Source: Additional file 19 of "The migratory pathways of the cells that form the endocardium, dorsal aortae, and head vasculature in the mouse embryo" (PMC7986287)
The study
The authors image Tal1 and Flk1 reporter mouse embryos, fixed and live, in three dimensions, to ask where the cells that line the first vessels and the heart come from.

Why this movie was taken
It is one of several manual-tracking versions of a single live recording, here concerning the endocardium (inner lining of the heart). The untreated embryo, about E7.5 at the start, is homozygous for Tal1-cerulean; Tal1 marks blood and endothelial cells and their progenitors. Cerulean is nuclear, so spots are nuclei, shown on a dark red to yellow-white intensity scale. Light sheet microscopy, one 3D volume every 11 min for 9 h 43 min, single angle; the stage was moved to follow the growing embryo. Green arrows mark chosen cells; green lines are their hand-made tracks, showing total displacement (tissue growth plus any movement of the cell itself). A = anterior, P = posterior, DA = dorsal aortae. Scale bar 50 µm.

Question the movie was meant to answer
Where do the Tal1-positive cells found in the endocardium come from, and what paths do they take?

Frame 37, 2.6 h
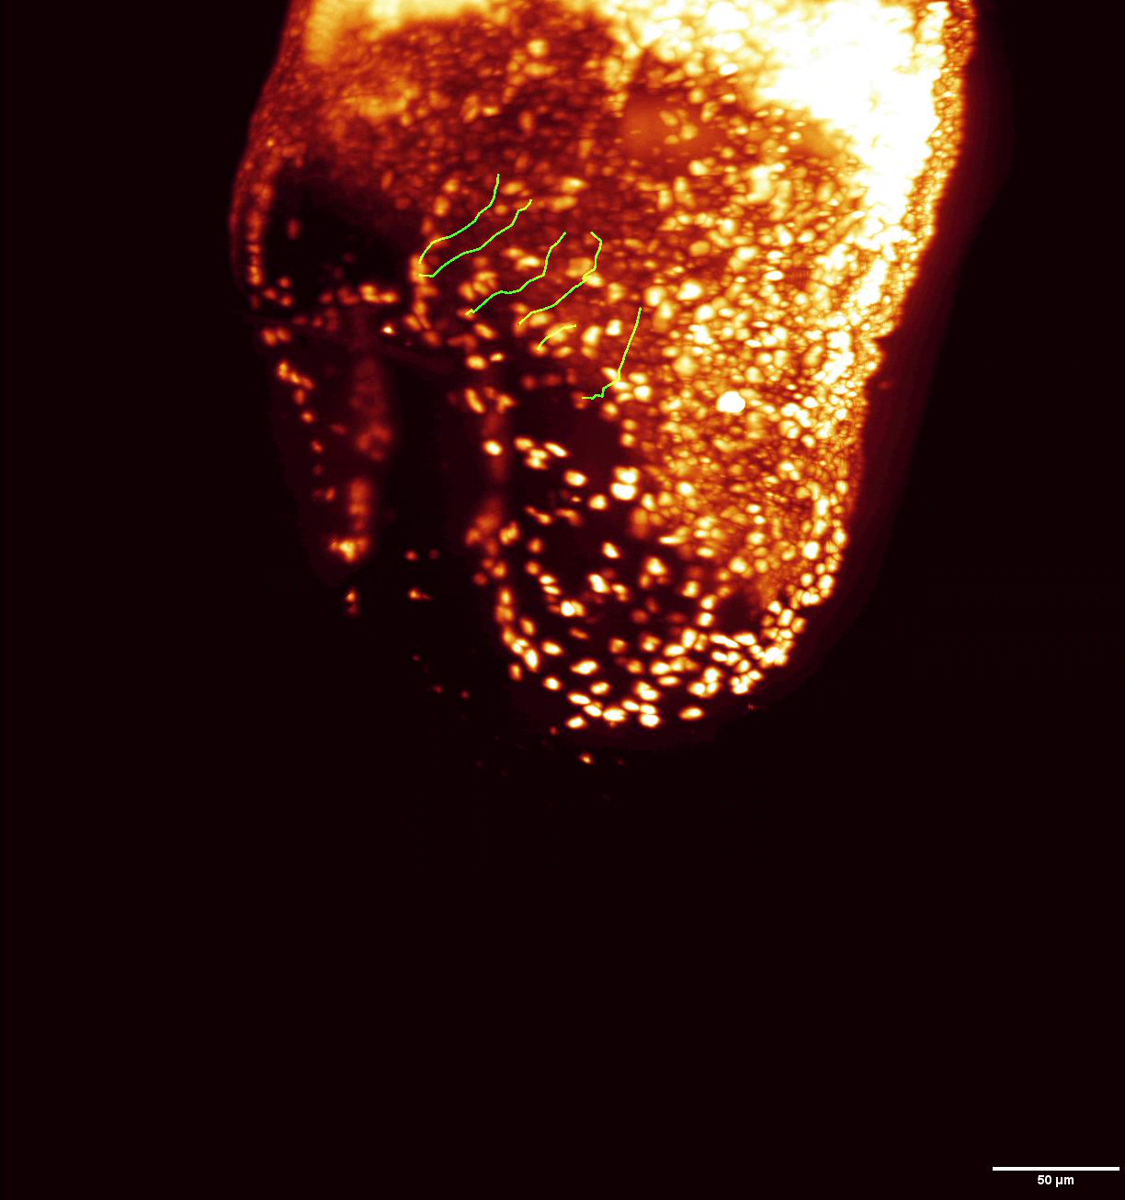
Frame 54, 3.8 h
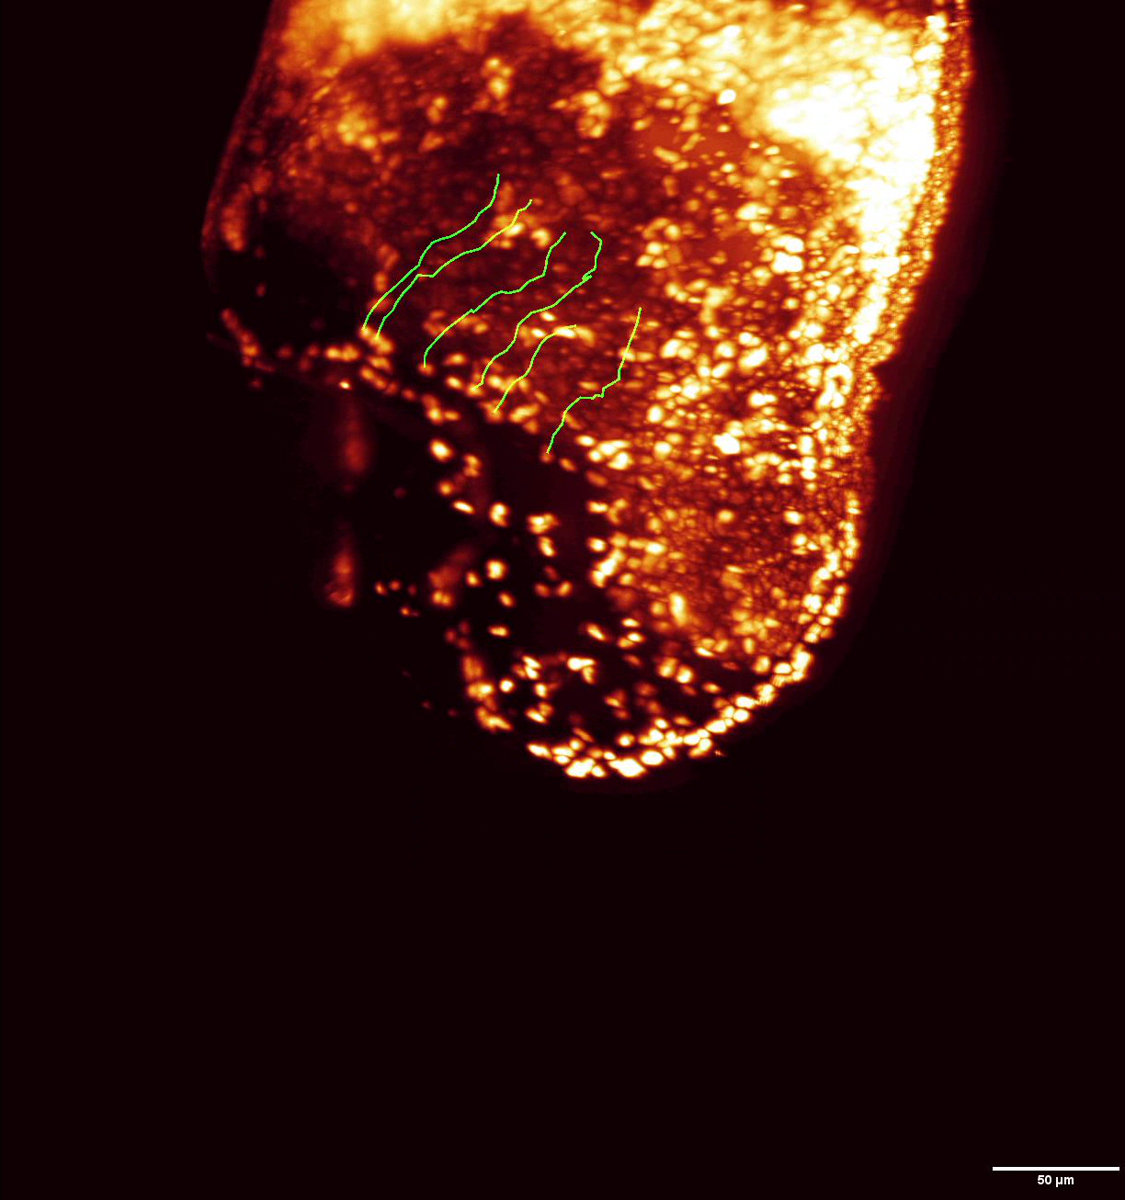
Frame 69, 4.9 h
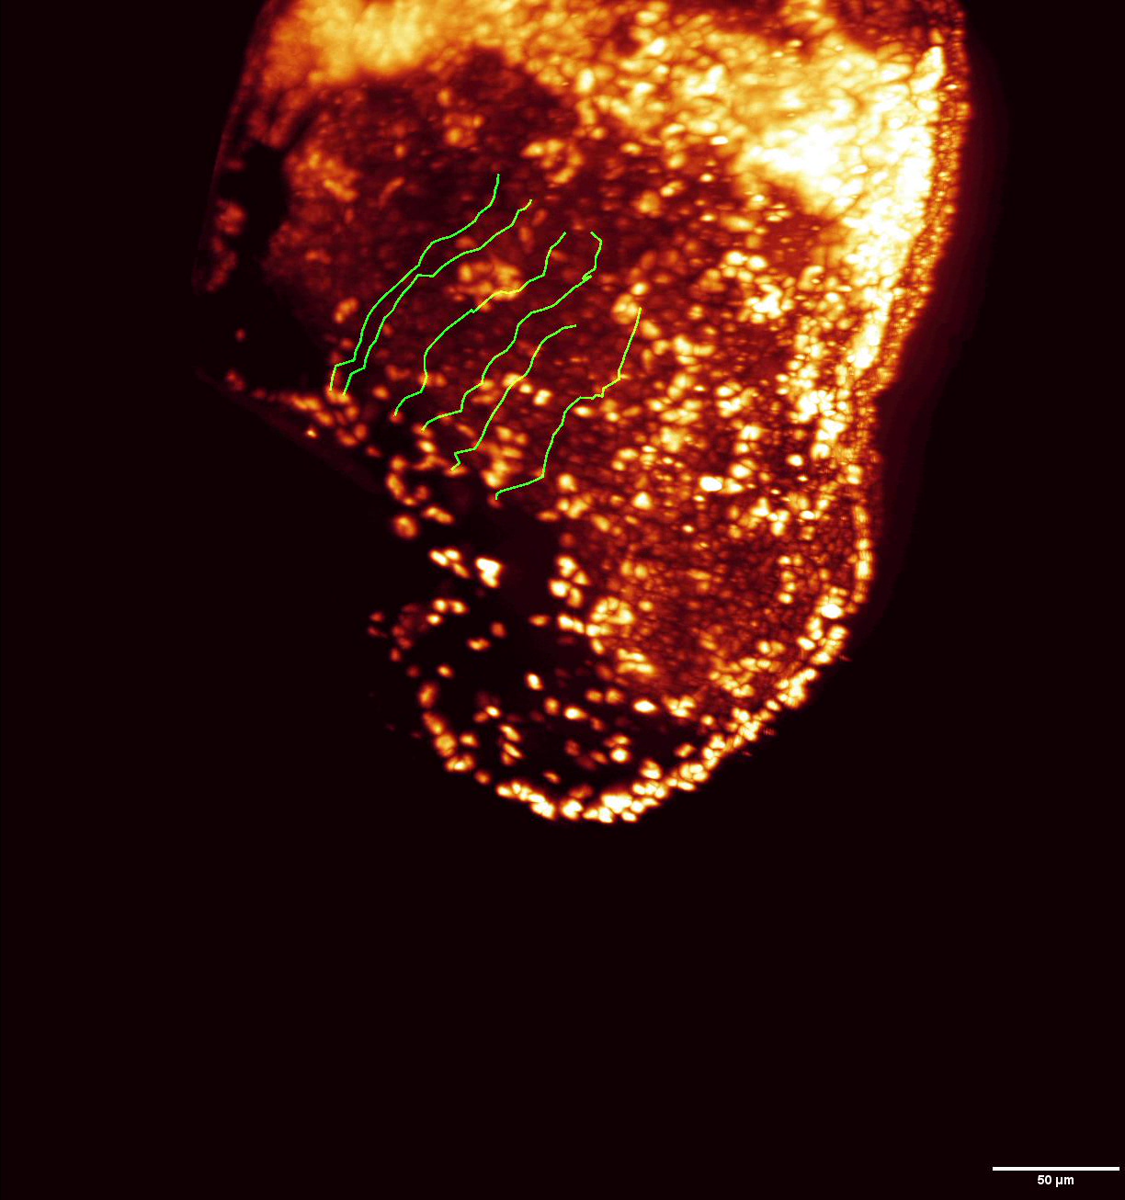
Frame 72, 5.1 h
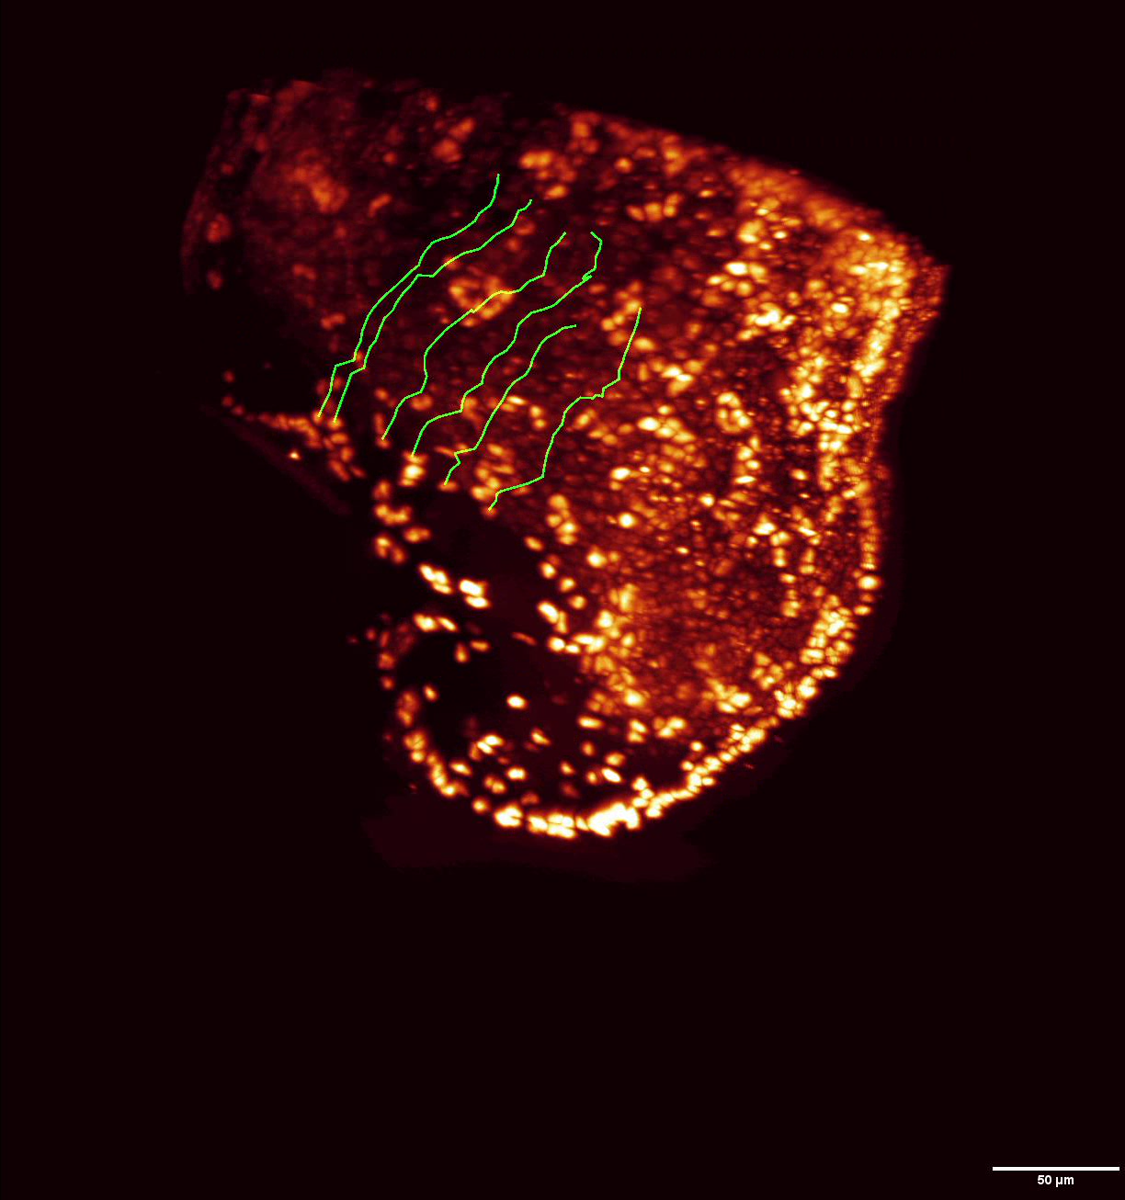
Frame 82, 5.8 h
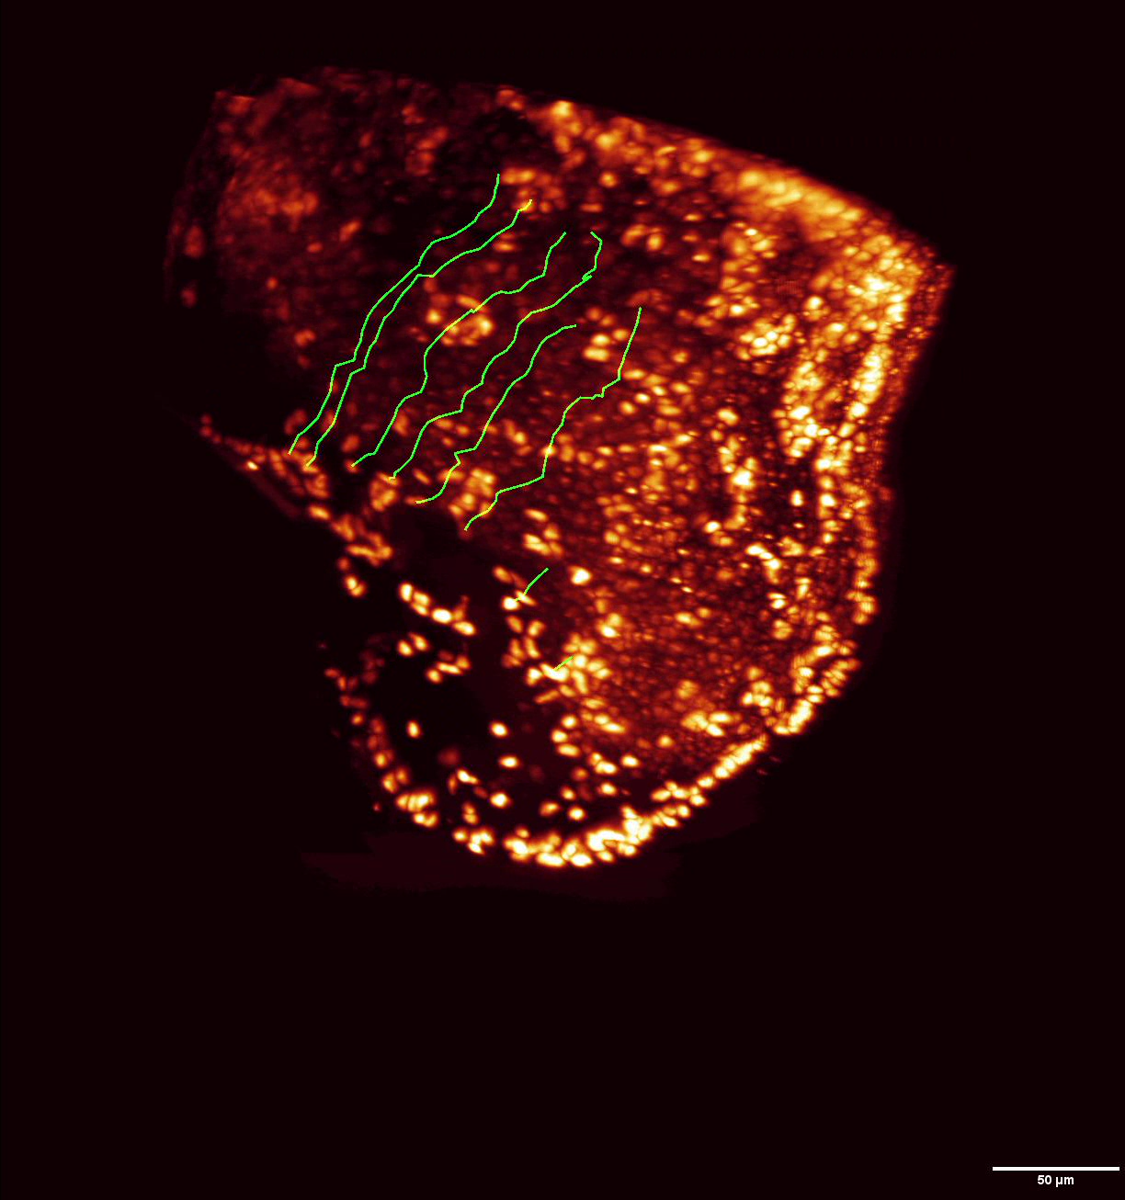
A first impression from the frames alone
A field of scattered Tal1-positive cells is cleared, leaving a nearly empty belt beside the aorta. Seen: at about 2-3 h many bright single nuclei fill the distal cup inside the margin. By about 5 h they are clearly fewer, by 7.4 h only a handful remain, and by 9 h the belt is almost bare, with an occasional lone nucleus. Over the same period the margin becomes a continuous line and the flank cells a network. The notes describe the line forming but not the emptying beside it. Inference: angioblasts may sort to the aorta or to the lateral plexus, or those in between may switch Tal1 off or die. A belt of Tal1-negative paraxial mesoderm expanding and pushing the two populations apart would look the same. Cerulean probably persists for hours, so rapid loss of a nucleus by Tal1 shutdown alone is less likely than movement.

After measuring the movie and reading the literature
Vessel precursors vacate the strip beside the aorta
In one early mouse embryo a strip beside the forming aorta loses most of its scattered vessel-forming cells after about six hours of filming, a clearing the source paper itself reports; here most that could be followed kept their distance from the aorta or fell further behind it.

The test that would settle where the cells go, following each nucleus in 3D against the surrounding tissue, cannot be run on this projection. What can be tested gives a mixed answer.

The emptying itself is real. Between the aortic margin and the flank population of one embryo, hand-drawn polygons held 20, 24, 19, 19, 9 and 3 nuclei at 3.1, 4.1, 5.1, 6.1, 7.6 and 9.5 h. Area changed little after 4 h. Thinning before 5 h is mostly dilution; loss of number comes after 6 h. The fall holds at four detection thresholds, but at the most permissive only from 24 to 11, so the belt is bare of bright nuclei, not certainly of faint ones. The contrast jump at frame 72 precedes the loss.

I then measured distance from the aortic edge. Of 14 late nuclei followed, none came more than 5 µm nearer, 6 fell farther behind and 8 hardly changed. Of 18 early nuclei followed, 2 came nearer, only one clearly joining the aortic line, 5 moved farther and 11 hardly changed. As a control, 15 of 15 aortic nuclei that could be followed stayed in the line. Six of 19 late belt nuclei ended at the flank edge; others lost identity there. So in this view, cells leave chiefly on the flank side, and balanced sorting is not shown. The aorta being carried away by growth, or the flank sheet advancing over nuclei, remain serious partial rivals. A few nuclei dim, but depth and rescaling confound this; no burst of fragments was seen. Active movement and any guidance cue are untested here.

Three other views of the same recording agree by eye but are not independent. Two fixed embryos are consistent: scattered cells at E7.75, dark bands at E8.

The finding is in the source paper. It says the Tal1-free gap widens, labels the avascular zone in Fig. 3, reports cells between aorta and heart joining one or the other with an example in Fig. 4, and states that the lateral plate mesoderm is cleared of Tal1-positive cells, citing Semaphorin 3E. The authors checked their tracks in 3D, which I could not, so my flank-side bias may partly reflect this viewing angle. The nearest other paper opened, on chick Nkx2.5 cells, shares the direction of migration but not, in the passages read, the clearing. Only a rough count and its timing are added.

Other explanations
1. Tissue expansion carrying the aorta away from the rest: raised to about 0.2 as main cause, since 6 of 14 late nuclei fall behind the aorta and 0 of 14 approach; against it alone, count falls 19 to 3 at near-constant area. No ubiquitous nuclear label exists to test it. 2. Flank sheet advancing over nuclei in projection: about 0.15; for: several nuclei (10, 13, 14, 17, 18) lose identity at the flank edge within 2 steps; against: 0 and 1 stay visible as they reach the edge, and other angles also empty by eye. 3. Tal1 fading in place: about 0.06; for: nucleus 3 dims 179 to 65 and 12 dims 131 to 76, and the lowest threshold still finds 11 objects at 9.5 h; against: depth and rescaling confound brightness and most bright nuclei do not fade first. 4. Death: about 0.02; no fragment burst by eye, no death marker. 5. Bleaching, contrast or focus: about 0.02; aortic and flank nuclei stay detectable in the same frames.

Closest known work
PMC7986287 (opened, the source): same belt, same recording, clearing and two-way joining stated; only a rough count with its timing is left as new. PMC5400512 (opened, passages; nearest other paper): live chick imaging of Nkx2.5-enhancer cells moving from extraembryonic/lateral plate mesoderm to heart and dorsal aorta; similar direction, different species and marker, no belt clearing in the passages read. PMC4468421 and PMC8863375 (search openings only, not opened): zebrafish angioblast migration to the midline, guided by Elabela or permitted by somite shape change. The Semaphorin 3E paper (reference 16) was not found by my searches and is known here only through the source's citation.

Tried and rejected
Automatic belt count failed. Links broke for many nuclei across frames 69-72, where the image jumps and is rescaled, so a second cohort was started at frame 87. My first claim of balanced two-way sorting was narrowed after the distance test, which found 0 of 14 late nuclei approaching the aorta by more than 5 µm. Nucleus 9, which I had counted as reaching the aorta, began only 13 µm from the hull and ended at 10 µm, so it is not evidence of approach.

